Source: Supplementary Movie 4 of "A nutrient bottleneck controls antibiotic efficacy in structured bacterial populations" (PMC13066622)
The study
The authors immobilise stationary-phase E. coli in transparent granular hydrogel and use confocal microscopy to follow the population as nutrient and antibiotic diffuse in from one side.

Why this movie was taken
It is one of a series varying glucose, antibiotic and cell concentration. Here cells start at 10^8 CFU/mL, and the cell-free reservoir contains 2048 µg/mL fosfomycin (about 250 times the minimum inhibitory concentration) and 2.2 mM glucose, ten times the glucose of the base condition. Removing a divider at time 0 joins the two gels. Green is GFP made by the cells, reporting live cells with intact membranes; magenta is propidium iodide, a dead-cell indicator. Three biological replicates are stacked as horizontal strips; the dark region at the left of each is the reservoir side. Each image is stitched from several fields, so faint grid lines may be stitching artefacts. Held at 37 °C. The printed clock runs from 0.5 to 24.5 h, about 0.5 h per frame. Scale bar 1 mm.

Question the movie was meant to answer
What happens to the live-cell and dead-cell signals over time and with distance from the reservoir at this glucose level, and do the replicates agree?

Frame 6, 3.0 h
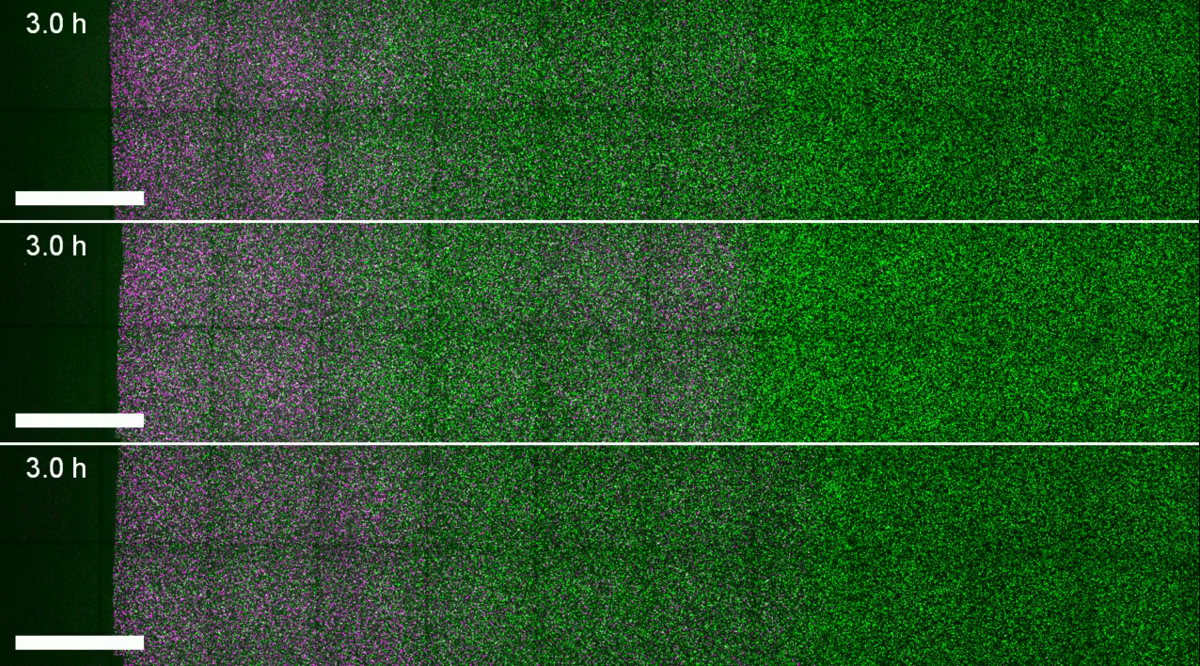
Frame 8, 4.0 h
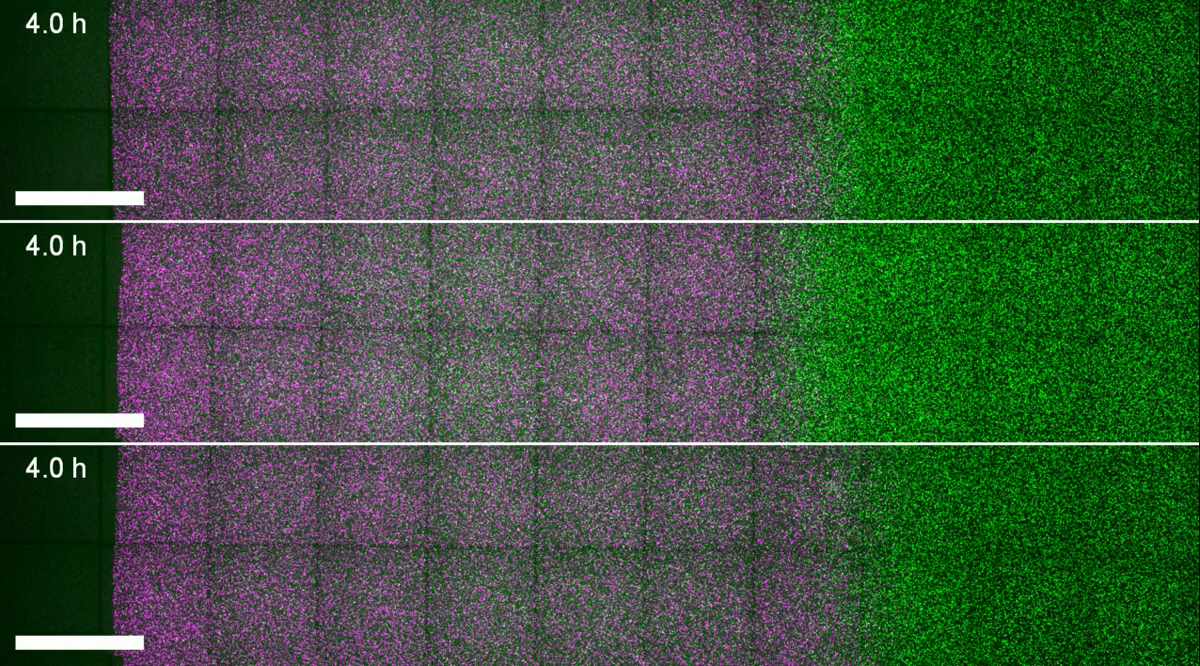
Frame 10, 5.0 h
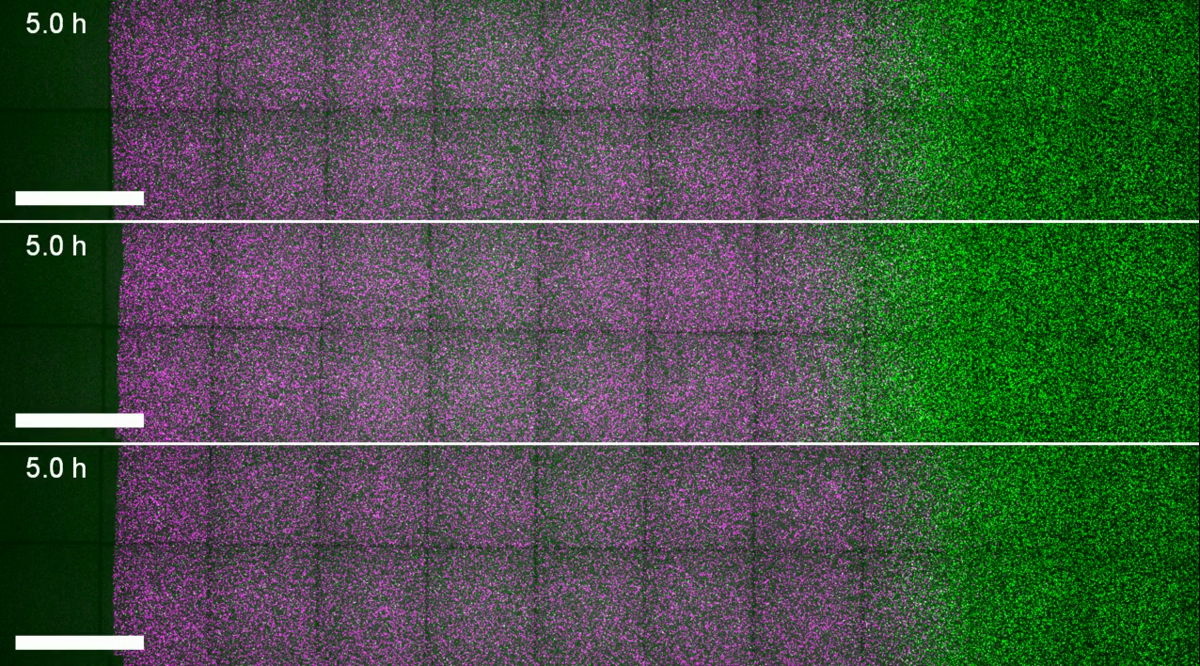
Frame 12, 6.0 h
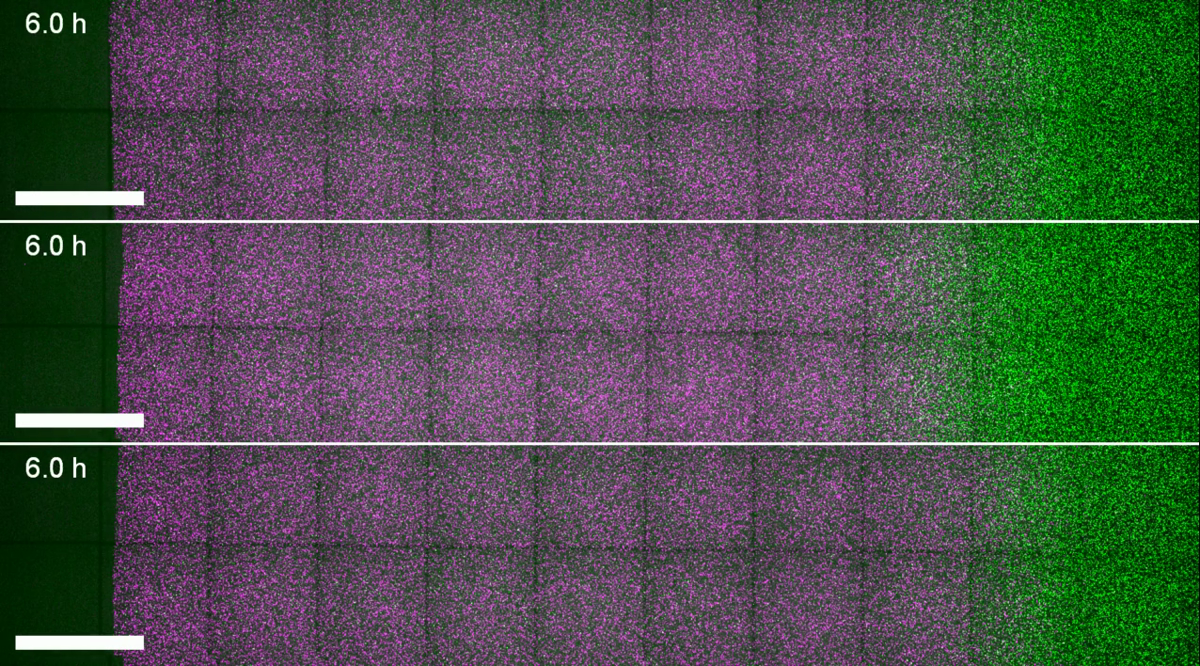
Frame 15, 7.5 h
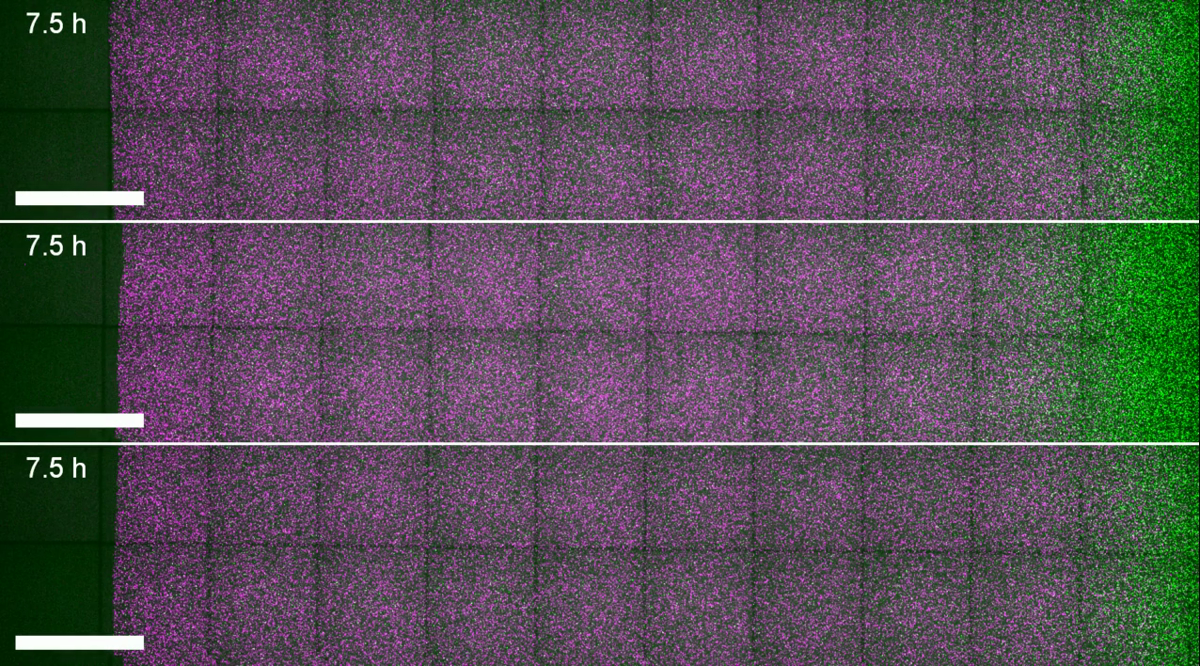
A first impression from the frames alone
Cells brighten in GFP before they die, marking a physiological state ahead of membrane failure. Seen: intact cells just beyond the front become about 40-60% brighter than at the start in all three replicates. The bright zone moves inward with the front and covers all remaining cells by 6-7.5 h. Established: making wall precursors and protein requires metabolic restart, and GFP brightness depends on synthesis, maturation and pH. Inference: the brightening reports waking cells and could predict who dies and when. Swelling, filamentation or growth before lysis could also raise GFP per area, so it need not be higher expression per cell.

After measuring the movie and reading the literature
Starved bacteria glow brighter before antibiotic death front
As sugar and antibiotic seep into a gel of starved bacteria, the deeper part of the population glows greener just before it dies, in 3 of 3 replicates, most likely because the cells have begun to grow; the authors already plotted this band and named it.

What is not tested comes first: no movie resolves single cells, blocks protein synthesis or measures GFP per unit biomass. The cause of the brightening, and whether it predicts an individual cell's death, cannot be shown here.

What is seen is solid. Starved E. coli receive glucose and a high fosfomycin dose from one side. About 6 mm and deeper, green rises to 1.36-1.54 times its early level in 9 of 9 blocks across 3 of 3 replicates, and is already up 30-43% before the dead-cell dye appears. The bright zone moves inward with the front and covers 98-100% of remaining live columns by 7-7.5 h in the two replicates with complete output.

The other movies supply controls. With fosfomycin but no glucose, 0 of 3 replicates show a band or killing. With ten times less glucose, 6 of 6 replicates at two drug doses show a stronger band, 1.5-1.7 times. So the brightening goes with glucose, as waking predicts.

Could it be GFP leaking from dead cells? Leakage is real: the cell-free reservoir brightens only when cells die. But in the low-glucose movie the green floor falls by a quarter to a half within 0.6 mm behind the front, in both replicates I could read, which a diffusing protein should not do. In Movie 4 that drop is slight, so a substantial leaked share there is not excluded.

Several measurements count against the simple reading. The first 4.8 mm of cells die with only 1-5% gain (6 of 6 replicate-zones). The rise is mainly a lift of dim pixels, with pixel contrast up 0-13% in two replicates and 15-23% in the third. The lead over death is about 2 h here but 6-7 h in low glucose and grows with depth, so brightening is not a clock; both events simply follow glucose.

The source paper already has this. Supplementary Fig. 7C plots GFP for exactly this condition beside simulated cell density, and panels A-B show the stronger low-glucose band. The authors' reply to reviewers calls it an enrichment zone of growing cells just ahead of the front, and cautions that GFP is an imperfect proxy for cell number. Fig. 3G shows the same peak in the model. The same plot shows some rise at 2-4 mm near the time of death, which weakens my near-source mismatch. Growth before lysis under wall inhibitors is known elsewhere.

Verdict: real, repeated, most likely nutrient-driven regrowth, and already reported. Little is left as new.

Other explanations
1. GFP released by dead cells diffusing ahead. For: reservoir green rises 19->45-49 in Movie 4 (the 2 replicates printed) and 18->36-44 in Movie 2 but stays 17-20 in Movie 1; Movie 4 floor stays high behind the front; the rise is mainly in dim pixels. Against: sharp floor drop behind the front in Movie 2, which a diffusing protein next to its source should not show. Sole cause about 0.1; a substantial contribution in Movie 4 is not excluded. The decisive test, a cell-free pocket ahead of the front, was not available.
2. More GFP per cell (restart of synthesis, maturation, pH, oxygen) without biomass gain. Untested; about 0.35 as the larger part.
3. Swelling or filamentation. Untested; speckle autocorrelation unchanged (0.58-0.62) but uninformative at this pixel size.
4. PI bleed-through. Excluded as main cause before PI arrives: 9 of 9 blocks already up 30-43%.
5. Display scaling, stitching, drift. Not the cause: local, moving, replicated, absent in Movie 1. Display compression does make the 40-60% figure non-quantitative.

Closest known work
PMC13066622 (source, opened): same observation, plotted for this condition and explained as growth ahead of the front; what is left is only the untested idea of GFP as a predictor of individual death.
PMC10333910 (passages opened): E. coli under beta-lactams; biomass rises transiently before decline, and lysis probability rises with filamentation. Same growth-before-lysis principle; different drug, no gradient.
PMC9927147 (passages opened): stationary-phase E. coli under ampicillin; cells that lysed had elongated faster than cells that only took up PI. Different drug and readout, no GFP brightening.
PMC4770409, PMC12993851 (abstracts only): wake-up medium and ampicillin sensitivity; metabolic state and fosfomycin efficacy.

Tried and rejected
Clipping and display rescaling as cause; PI bleed-through; leaked GFP as sole cause; speckle size as a growth test, uninformative; blank-subtraction including the scale bar, discarded and redone; brightening onset as a fixed-lead predictor. Movie 5 not quantified. Searches found no closer case of GFP rise before antibiotic death. In my first draft I mislabelled Movie 7 as Movie 8; corrected.

